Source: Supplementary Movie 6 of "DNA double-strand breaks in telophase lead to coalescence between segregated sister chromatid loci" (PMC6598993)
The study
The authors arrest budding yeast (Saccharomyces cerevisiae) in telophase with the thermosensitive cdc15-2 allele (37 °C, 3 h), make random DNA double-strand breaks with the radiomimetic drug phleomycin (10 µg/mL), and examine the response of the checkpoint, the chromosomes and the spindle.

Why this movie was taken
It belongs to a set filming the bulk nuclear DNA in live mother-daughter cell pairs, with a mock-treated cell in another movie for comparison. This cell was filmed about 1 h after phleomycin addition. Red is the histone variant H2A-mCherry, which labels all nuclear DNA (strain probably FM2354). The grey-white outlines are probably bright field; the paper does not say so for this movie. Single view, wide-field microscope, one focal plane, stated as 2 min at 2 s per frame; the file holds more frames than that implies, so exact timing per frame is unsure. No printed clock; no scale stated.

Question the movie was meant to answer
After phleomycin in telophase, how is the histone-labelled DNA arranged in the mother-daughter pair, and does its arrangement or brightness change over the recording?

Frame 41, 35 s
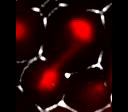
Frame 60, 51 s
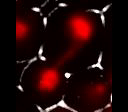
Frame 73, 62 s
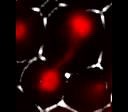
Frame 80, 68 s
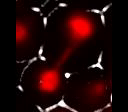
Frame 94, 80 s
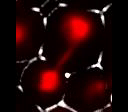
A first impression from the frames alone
A neighbouring cell's histone signal changes from a diffuse cloud with one bright spot into a curved band, then a long streak. Seen: at 0-20 s this cell has a broad, dim H2A-mCherry cloud. By about 27-60 s a small brighter spot stands out toward its outer side. At about 82-92 s the signal is a comma-shaped band. From about 96 s to the end it is a long, fairly even streak reaching toward the edge of the field, while the cell outlines stay put. The earlier notes only say this nucleus shifts. Inference: a stretched nucleus or chromatin bridge may be turning into the focal plane, or chromatin may be drawn out along the passage toward a partner body outside the field. This looks like a larger rearrangement than anything in the main pair, and it runs mostly one way over about a minute. Reorientation of an already elongated nucleus is the simplest explanation; active elongation or chromatin passing through a neck would be more novel.

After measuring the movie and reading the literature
Blurry DNA patch in neighbour sharpens into streak
In one damaged yeast cell at the edge of the picture, a blurred patch of DNA sharpens into a thin streak, perhaps because an already stretched nucleus or DNA bridge slides and tilts into focus, but a single focal plane cannot rule out real stretching.

Untested first: the film has one focal plane, the cell's partner is cropped away and there is no envelope or pole marker. Whether DNA tilts or stretches cannot be decided, and the cause is unknown. Everything below rests on one neighbour in one movie.

A yeast nucleus stays enclosed during division and can be stretched through the neck between mother and daughter. In this paper, cells held in telophase and damaged with phleomycin form thin, histone-poor DNA bridges.

The change of appearance is real. The histone signal begins as a wide cloud with one brighter spot, becomes a comma and ends as a thin streak. Its width falls from 17.3 +/- 2.5 to 9.6 +/- 1.5 pixels, and light beneath it from about 65 to 22 units. The signal is unclipped and rests on 59 distinct images.

Three parts of the first description fail or shrink. The change is uneven, greatest at about 83-98 s. The extension to the frame edge is not secure, because steady rim light lies there. And it is not larger than anything in the main pair: in the same measure the pair's bridge changes more, and another neighbour also rises at that time.

The likeliest reading, at about 0.55, is an elongated body moving and tilting into focus. Total light shows no gain, as expected when blurred light is gathered into a band. The comma, shifted three pixels and blurred, reproduces 93-95% of the pattern of the cloud-and-spot state with almost no added brightness. Going from the late streak is harder. A better fit than my first one reaches 94%, but only with a seven-pixel slide and 1.45-fold brightening; with neither added brightness it is 85%, in a wider box 80%, and without the slide 49%. The blurred streak peaks at 72 where 127 is seen. A rod first partly end-on would explain that; real unfolding, at about 0.27, would too. A focus change across the field, at about 0.12, is favoured by the shared timing but opposed by the static outlines and the quiet lower mass.

The event was seen in 0 of 3 other histone films, whose neighbours are clipped or cut off, so this says little.

The source reports dynamic bridges and DNA traffic across the neck, but not this cell in the text and figures opened. The nearest outside paper I opened describes chromatin repeatedly crossing the neck in a different arrest, citing DNA damage as another trigger. What remains new is at most one more example, in telophase. A fast z-stack, or the uncropped field, would settle it.

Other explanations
1. True reshaping of chromatin in the cell or toward a neck. ~0.27. For: spot dims (118 -> 89) while the arm brightens; late -> middle does not fit without added brightness; comma -> late fits only 0.82 and middle -> late 0.78. Against: narrowing dominates; no total gain; nothing secure beyond x~106.

2. Change of focus or stage height for the whole field. ~0.12, raised. For: bridge and left neighbour also change more at ~83-98 s, and the upper mass has a wider halo late (821 -> ~900 px). Against: cell outlines static, lower mass quiet at that time (0.06-0.07), pair edge gradients flat though clipped, and pure blur without a slide gives R2 0.49.

3. Blur from a neighbour beyond the right edge. ~0.04. Against: rim light fades (22-26 -> 10-12) while the streak sharpens.

4. Compression or thresholding alone. ~0.02. It affects length and corners only.

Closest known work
Nearest outside the source: PMC5365125 (opened). In Cdc20-depleted arrest, labelled chromatin and spindle repeatedly cross the neck and the envelope changes shape; it cites DNA damage as another trigger and opposed pulling by cytoplasmic microtubules. Differs: pre-anaphase, no phleomycin. Left as new: at most one more cell in telophase arrest, at 2 s, with cause unknown.

Source PMC6598993 (opened): dynamic bridges and chromatin traffic after phleomycin; this neighbour is not described.

PMC10298490 (opened): review of bowtie, hourglass and dumbbell nuclei in closed mitosis.

PMC5633387 (opened): stretched H2A-GFP across the neck in top2 mutants.

PMC6028458 (passages): damage-induced nuclear microtubules move lesions, not whole nuclei.

PMC12604858 (passages): telophase breaks and cohesin; no matching H2A film in passages searched.

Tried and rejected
Half-peak length: merges with rim light once the peak dims. First affine fits: poor optimisation; their R2 of 0.75 for streak -> middle state is withdrawn and replaced by checks, where the fit reaches 0.94 only with a 7 px slide and extra gain. Claim that the change exceeds the main pair: rejected, the bridge changes more. Main pair as bleaching standard: clipped, ring sums gave +4%. Other movies' neighbours: clipped or leaving the crop. Three searches for damage-induced nuclear movement through the neck found no direct telophase match.

